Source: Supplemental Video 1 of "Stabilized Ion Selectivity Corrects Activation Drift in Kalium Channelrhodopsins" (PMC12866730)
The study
The authors express several KCR variants, light-gated channels intended to silence cells, in Drosophila and C. elegans and compare what light does to behaviour and electrical activity.

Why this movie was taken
It belongs to the C. elegans body length assay. Young transgenic worms carry wild-type KCR1 or its point mutant KCR1-C29D in body wall muscle (pmyo-3 promoter; channel fused to mCherry, with GFP from the same construct). Fluorescence is not what is imaged here: the worm appears dark on a red, transmitted-light background, on an unseeded agar plate. The described protocol is 30 s: 5 s before stimulation, 10 s of green light (535 nm, 1 mW/mm²), then 15 s after. The printed clock runs from 00:00 to 00:29 (read as min:s). No scale bar is visible. The first and last frames show no genotype label, so it is unsure which genotype is seen, or whether clips of both follow each other with the clock restarting.

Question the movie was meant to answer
How do the worm's body length, posture and locomotion compare before, during and after the light, and does this depend on the channel variant?

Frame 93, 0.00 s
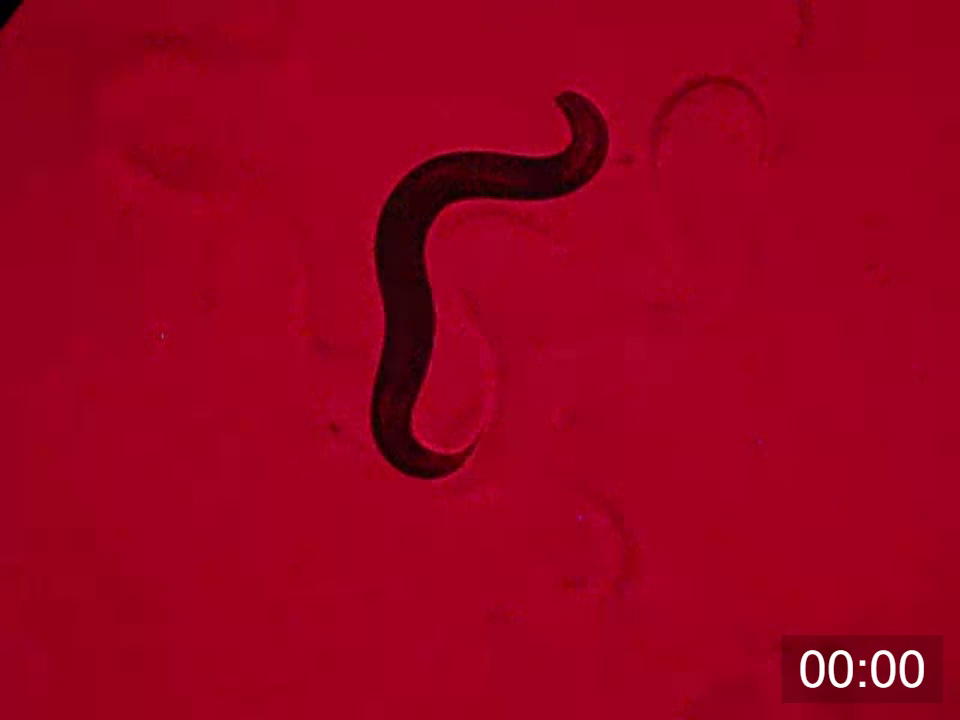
A young *C. elegans* carrying wild-type KCR1, named in the title just before this frame, lies on bare agar with its body wall muscle probably still unstimulated, since the protocol begins with 5 s without green light. Four longitudinal bands of this muscle pull against a pressurised body and elastic cuticle. From other work, cholinergic motor neurons excite muscle on one side while GABAergic neurons relax the opposite side, and the alternation passes along the body as a crawling wave. Body length therefore reports overall muscle tone: shared contraction shortens the worm, and relaxation lets it lengthen.

Opening a potassium channel should let potassium leave, hold the membrane near the potassium equilibrium potential, oppose calcium entry and relax the muscle. Wild-type KCR1 also passes some sodium, which could depolarise muscle instead; C29D was described as more potassium-selective (PMC11043423). The light pulse tests which effect wins. The title adds "+ATR", the retinal cofactor the channel needs to absorb light.

For now, alternating bends run from the blunt end, probably the head, to the finely tapered tail, so muscle tone differs between the two sides along the body, as in normal crawling. The body is neither limp and straight nor evenly shortened. Curved tracks in the agar suggest earlier crawling, but one frame cannot show whether the worm is moving now.

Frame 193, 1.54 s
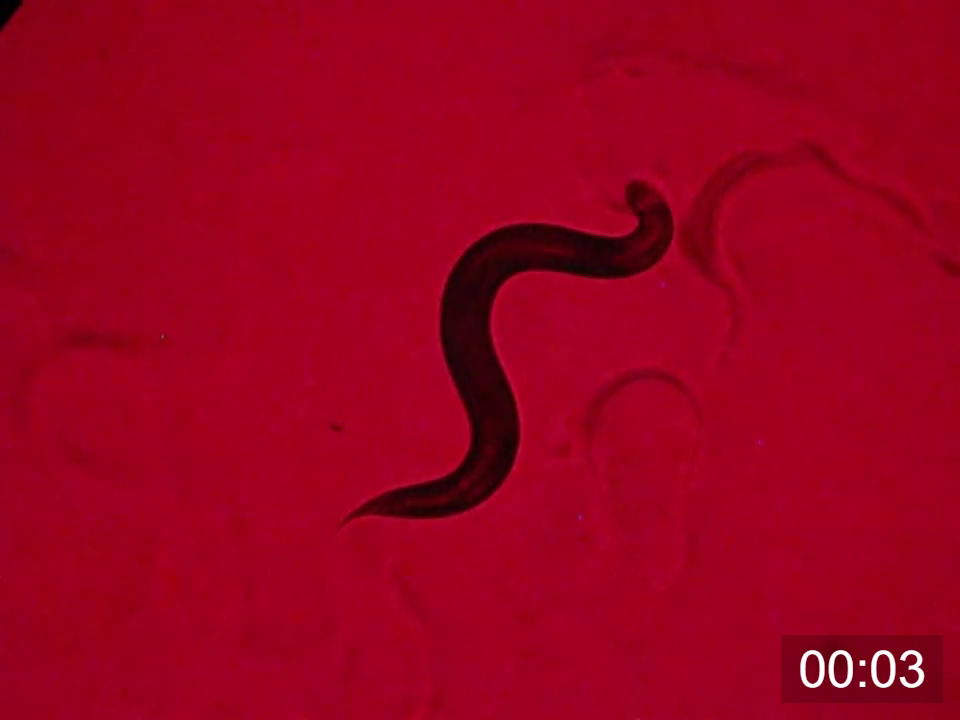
The wild-type KCR1 worm is crawling forward with its motor circuit and body wall muscle working normally, so the channel, still without green light, does not visibly impair the muscle. The printed clock has advanced about 3 s, still inside the 5 s baseline. The blunt end leads, which supports calling it the head. Measured against old agar tracks, both ends shift by about two-fifths of body length, and along its winding path the body slides more than half its length, as the view moves to follow it.

The head swings to one side, then back, returning close to its starting posture, so about one undulation takes 3 s. Each bend starts at the head and passes tailward relative to the body, while the tail follows the path. In other work, B-type cholinergic motor neurons drive forward crawling, partly by sensing the bend ahead of them; that circuit is probably acting here.

No uniform shortening or limpness appears, and traced length is steady, so muscle tone alternates between sides without an obvious overall shift. This is the reference for the light response.

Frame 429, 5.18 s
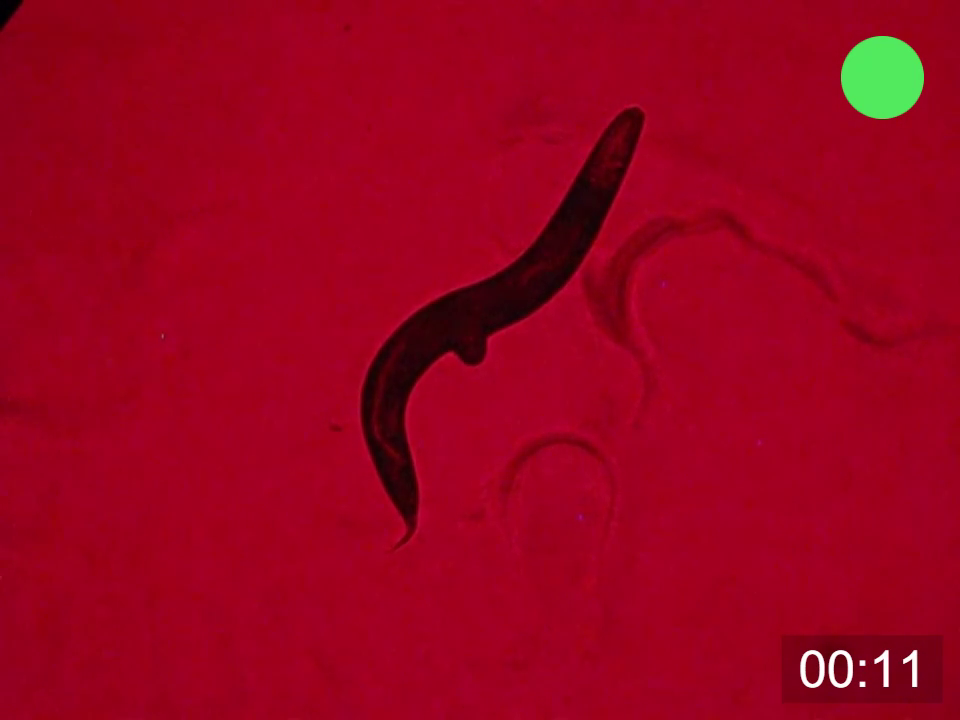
Green light, marked on from 00:05, stops the wild-type KCR1 worm almost at once, and its muscle then contracts slowly. Within about 0.3 s it no longer moves along the agar; the last head bend is held for roughly a second, then fades between 00:06 and 00:08 as the trunk bends flatten. The bending wave is lost, so the motor neurons' alternating drive no longer controls the muscle.

Length changes in two phases. For less than a second the body is about 3% longer than at baseline, a small change that suggests brief relaxation. It then shortens steadily and thickens slightly, reaching about a tenth below baseline by 00:11. Sustained shortening argues against simple silencing and suggests depolarisation, perhaps through sodium entry. In other work, KCR1's preference for potassium over sodium falls during illumination (PMC9765531), which could turn early relaxation into contraction, and channels that depolarise this muscle shorten worms by about 13-15% (PMC5794093).

Between 00:10 and 00:11 a rounded bulge appears abruptly at midbody, where the vulva lies, probably an egg being expelled or vulval tissue pushed out. Contracting body wall muscle would raise internal pressure, and *myo-3* is also active in vulval muscle in other work, so the channel may act there directly.

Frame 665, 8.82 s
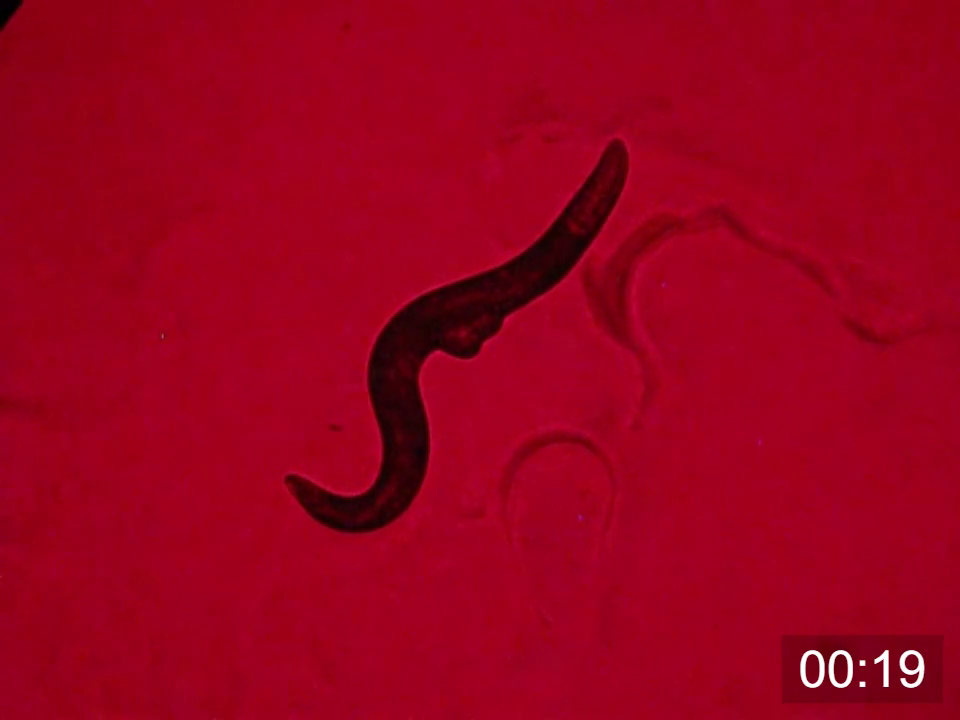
The wild-type KCR1 muscle loses its shared contraction and regains alternating tone soon after the light ends, so the block depends on the open channel and reverses quickly. While the light marker stays on, the worm lies arrested and keeps shortening slightly. By 00:15 the marker is gone, the head tip bends, and within half a second the head extends forward while the tail stays put. By 00:16 the tail swings into a deep hook and the body slides backward by about a tenth of its length, a short reversal, then movement slows. A-type motor neurons drive reversals in other work; their role here is a guess.

Traced along its curves, the body grows by about an eighth from its shortest length under light and slims, ending near its baseline length by 00:19. Lengthening as the channel closes supports light-driven contraction, probably by depolarisation, over relaxation.

At 00:13, still under light, the midbody bulge abruptly gained a second lobe. It then stayed put on the agar while the head drew closer to it, so it is more likely expelled eggs than protruding vulval tissue. Contraction of body wall or vulval muscle could have pushed them out.

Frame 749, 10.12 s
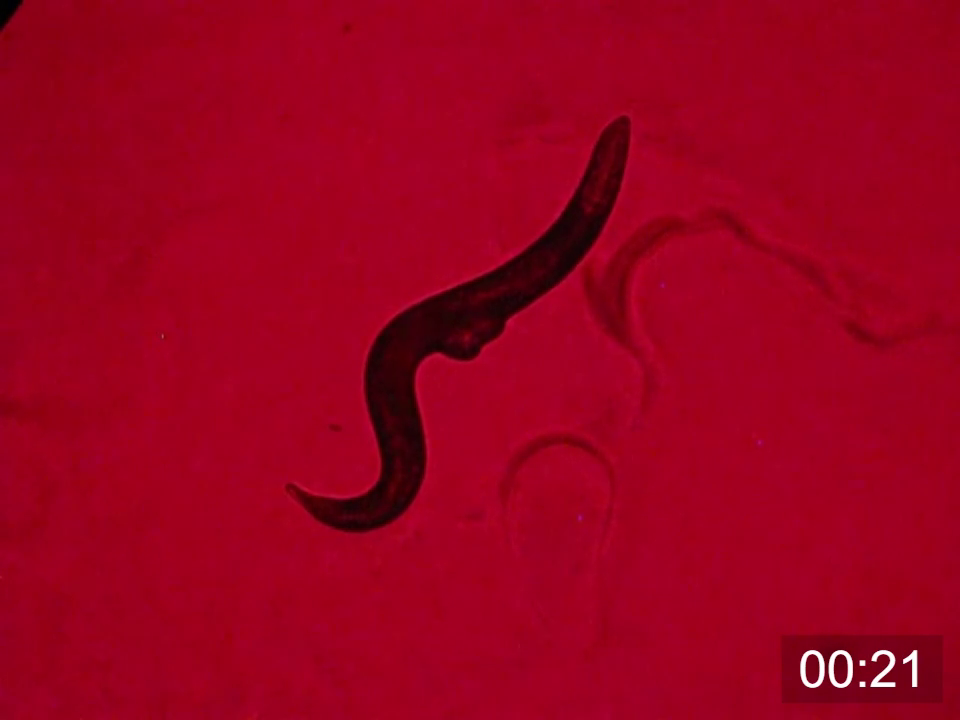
The worm's head is moving freely again while the rest of the body pauses, about five seconds after the light ended. Between 00:19 and 00:21 the head bends to one side, straightens, bends to the other and then reaches slightly forward, at a rhythm close to that of earlier crawling. The midbody and tail bends stay nearly fixed against the agar tracks, so no bending wave travels tailward.

The head muscles can therefore contract and relax alternately. In other work, head motor neurons such as SMD and RMD drive these swings partly independently of the ventral cord neurons that move the body. The trunk keeps its deep bends instead of flattening as it did under light, so it is probably paused by its circuit rather than still blocked by the channel, although residual muscle depolarisation cannot be excluded.

The slight forward reach is too small to separate further lengthening from head movement. The midbody mass stays put, but so does the body beside it, so this does not further test whether it is eggs.

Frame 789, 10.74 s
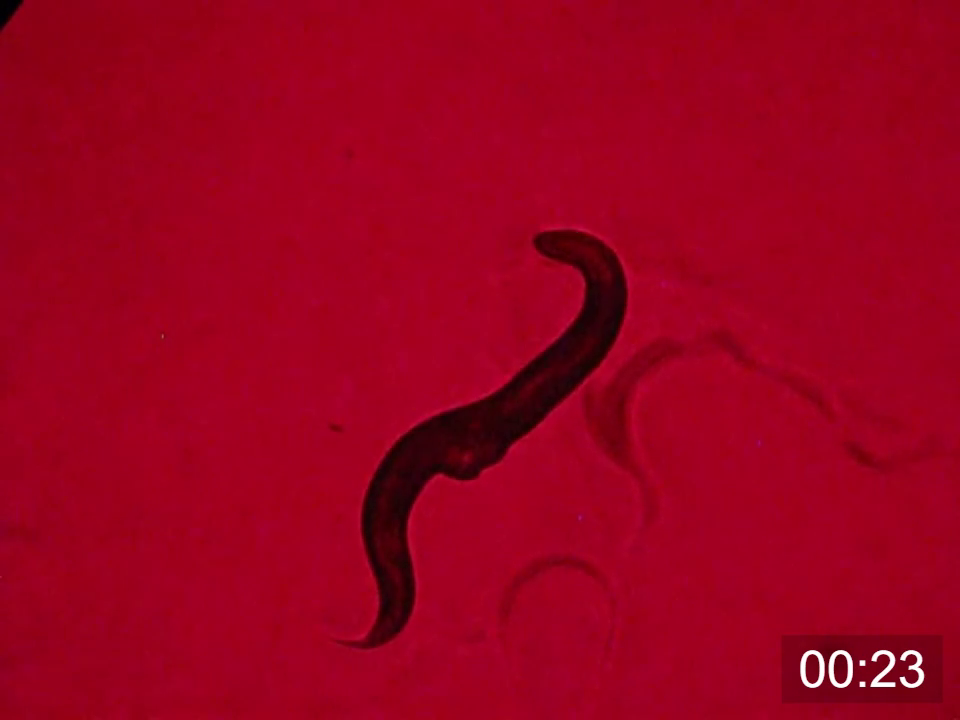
The worm has resumed forward crawling about seven seconds after the light ended, so head swinging is again coupled to a wave of trunk contraction. The head curls into a deep hook, and measured against the agar tracks the body advances along its path by about a tenth of its length. The trunk bends hold their place on the agar while the body slides through them, so each bend passes tailward, and the tail hook shortens as the tail follows. This supports the earlier halt as a circuit pause, not a lasting block, and B-type motor neurons are probably driving the trunk again. Progress is only about a third of the baseline rate, perhaps because the worm is only restarting.

The midbody mass stays fixed on the agar while the body slides past, so it now sits farther from the head along the body. That strengthens the case for expelled eggs over attached vulval tissue. If they left through the ventral vulva, the head is bending dorsally.

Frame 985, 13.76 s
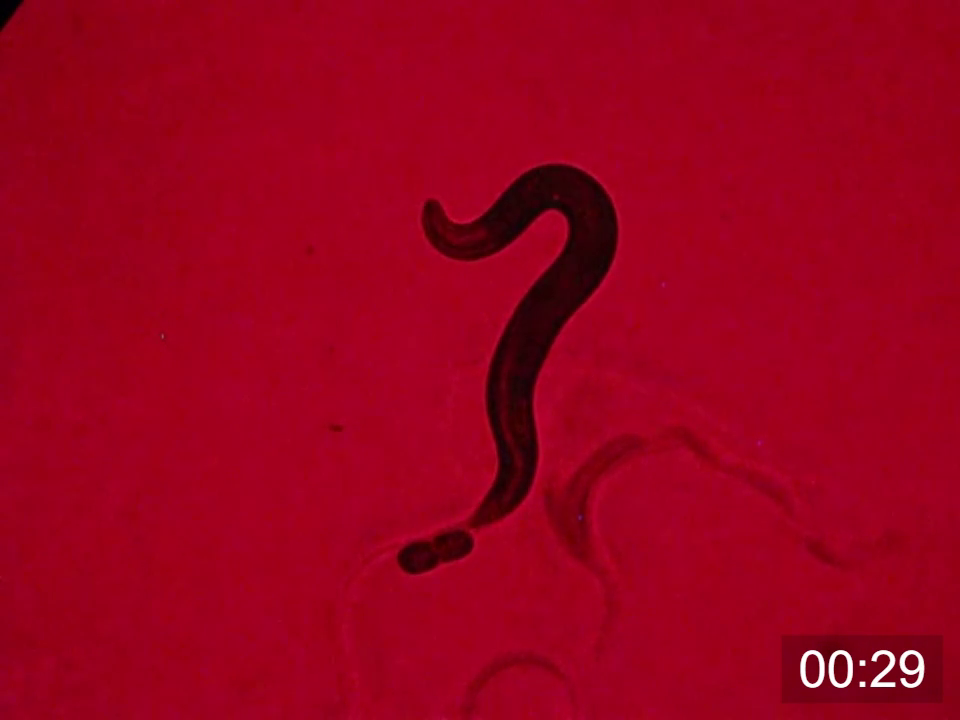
The worm crawls forward in sustained fashion by 00:29, 14 s after the light ended, so its muscle and motor circuit have recovered coordinated alternation. The head swings across and returns in about 5 s, against 3 s before light, and its new bends travel tailward. The body advances about half its length in 6 s, still roughly half its baseline rate, but the tail gains ground fastest in the last seconds. Traced length shows no clear further change.

As the body slides away, two touching ovals remain on the agar, with the tail tip just beyond them. This settles that the midbody mass was two eggs and the worm is a gravid adult. They emerged under light, one after the other about 2 s apart, and in other work lack of food suppresses egg laying, so muscle contraction probably expelled them, though spontaneous laying remains possible.

Arrest, shortening and egg release together suggest that light mainly and reversibly excites muscle carrying wild-type KCR1 rather than silencing it, possibly through the channel's sodium leak. One worm cannot compare variants.

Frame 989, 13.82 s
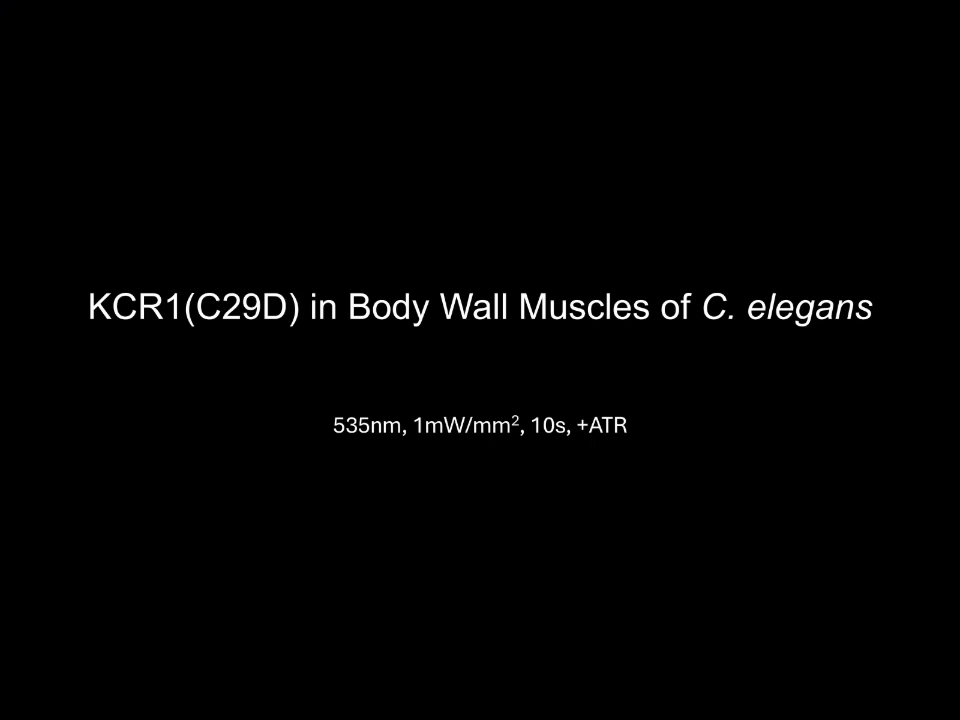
The experiment now turns to a second genotype: the title announces body wall muscle carrying KCR1-C29D, with the same 10 s of green light. No worm is visible, so this interval shows no new physiology. The first worm, titled KCR1(WT), carried the wild-type channel, so its shortening fits a sodium leak depolarising the muscle, but does not prove it.

"+ATR" means the worms received all-trans retinal, the light-absorbing cofactor. In other work, *C. elegans* makes too little retinal of its own, so opsin-based channels work only when it is supplied. Both genotypes had it, so retinal supply should not explain a difference.

The comparison now tests the mechanism. If C29D passes less sodium, its open channel should hold muscle nearer the potassium equilibrium potential, so light should stop crawling with relaxation and lengthening. Shortening, as in the first worm, would weaken the sodium-leak explanation. Egg release would be less informative, since it can be spontaneous.

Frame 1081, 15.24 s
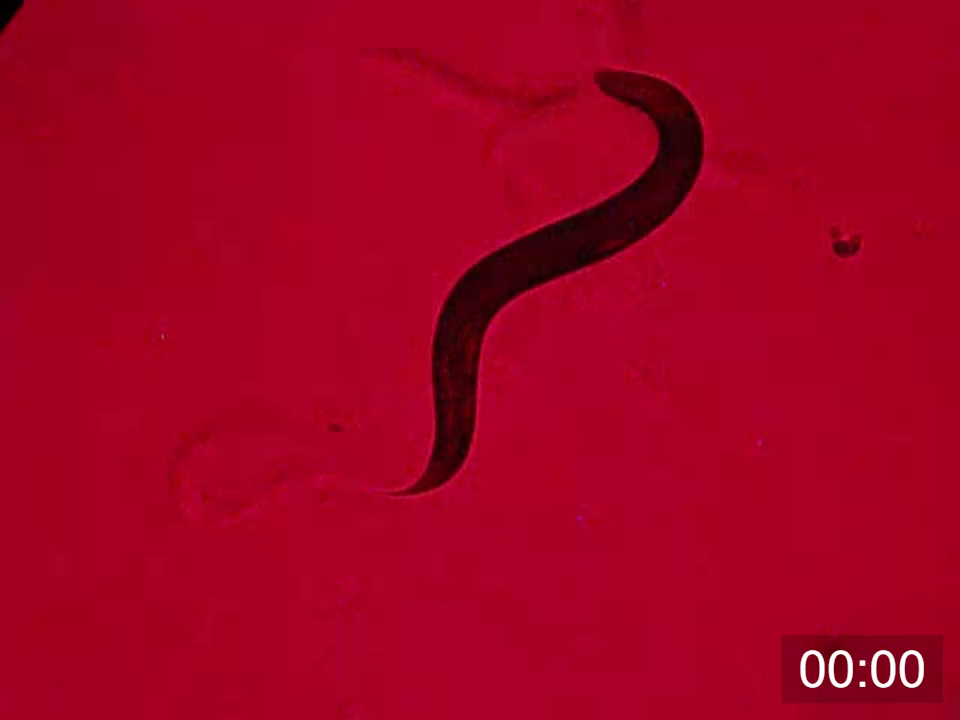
A second worm, carrying KCR1-C29D according to the title, now lies on the agar in its baseline period before green light, with the clock restarted at 00:00. Its muscle tone alternates normally along the body: a deep bend behind the blunt, presumed head end, an opposite bend at midbody, and another reversal toward the tapered tail. Unstimulated C29D therefore leaves the muscle able to shape crawling bends, and the worm is neither limp nor straightened as the first worm was under light.

A curved track runs on from the tail tip, so the worm probably crawled forward along it, although one frame cannot show whether it is moving now. Because individuals differ in size, its light response must be judged against its own length and thickness here, not the first worm's. A small pale slit at the edge near midbody may be the vulva, but that is a guess. No eggs lie beside it, which gives a clean starting point for detecting expulsion.

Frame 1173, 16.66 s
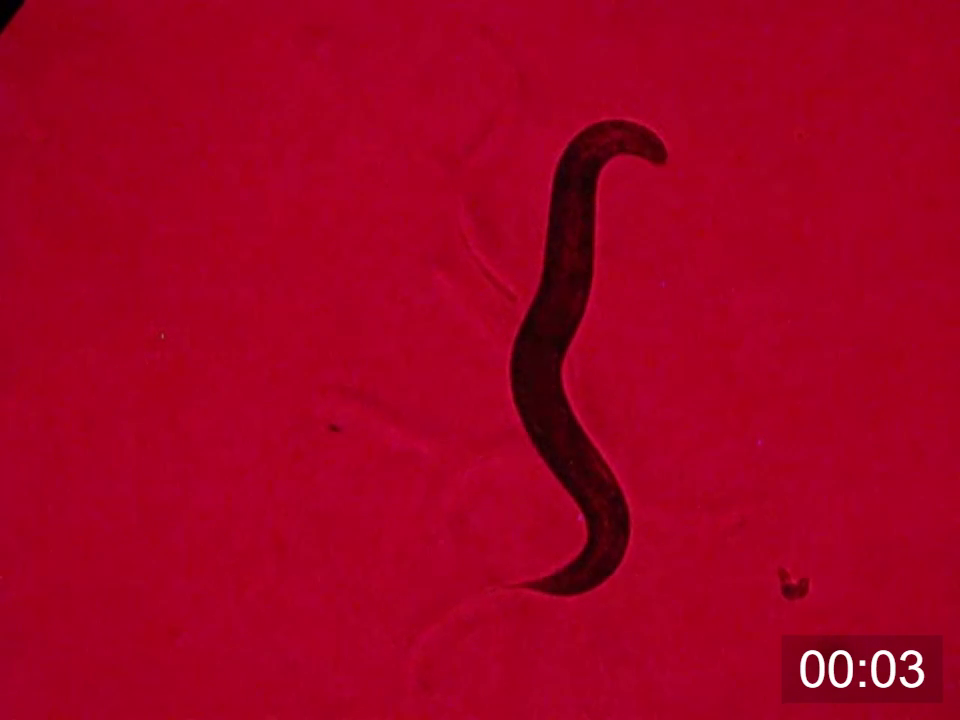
The C29D worm crawls forward before its light pulse, so its motor neurons and body wall muscle work well with the channel closed. The blunt end leads, confirming it as the head, and the tail follows a fresh track. Measured against debris on the agar, the body advances about half its length in 3 s, an average speed close to the first worm's, although it is faster in the first 2 s. One full head swing takes about 2 s, quicker than in the first worm, a difference that could be individual rather than due to genotype. Trunk bends hold their place on the agar as the body slides through them, so the contraction wave passes tailward.

From about 00:02 progress slows to less than half, the bends behind the head become shallower and the head curls into a deep hook. No light marker is on, so this is probably spontaneous, perhaps the start of a pause or turn. Some slowing and flattening therefore precede the light and should not be credited to C29D. Traced length is steady, a sounder reference, and no eggs appear.

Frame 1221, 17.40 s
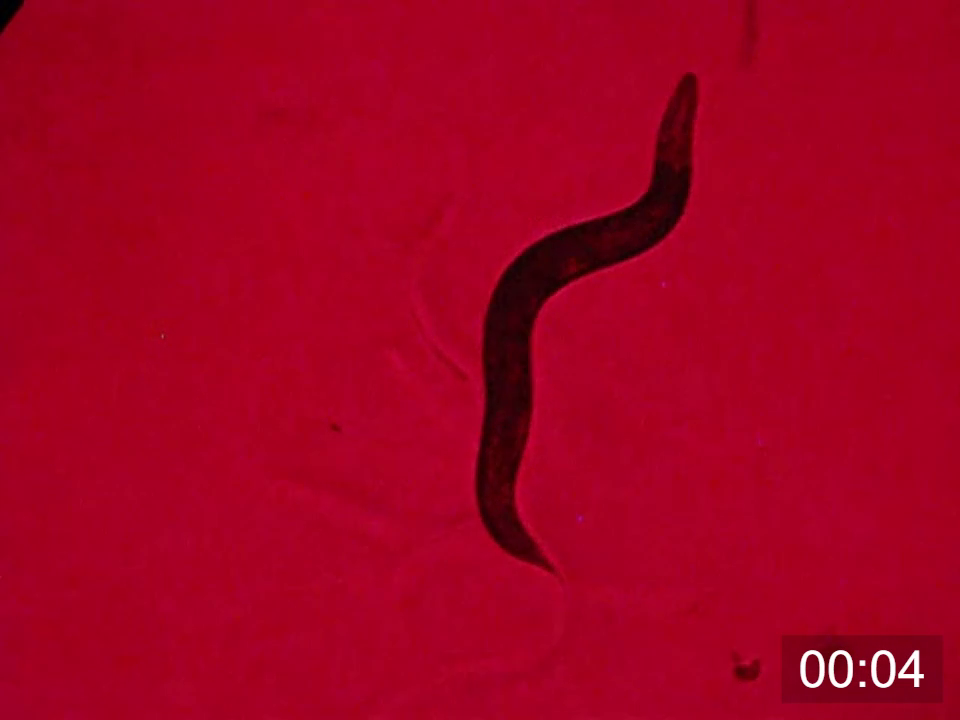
The C29D worm picks up speed again before any light, so the slowing I noted was brief and spontaneous. The deep head hook was an ordinary crawling bend, not the start of a pause or turn. By 00:04 the head has uncurled, swung to the opposite side and reached forward. Measured against the agar tracks, the body advances over a quarter of its length in about 1.5 s, roughly two-thirds of its initial speed.

The former head hook is now the first trunk bend, the midbody bend lies near the tail, and the old tail bend has run off the end. Contraction thus still passes tailward, probably under B-type motor neurons, with head motor neurons starting each new bend. The front of the body is paler than the tissue behind it, probably pharynx ahead of darker intestine, which supports calling this end the head.

Traced length shows no clear change and no eggs appear, so light will reach an actively crawling worm, making any arrest easier to attribute to the channel.

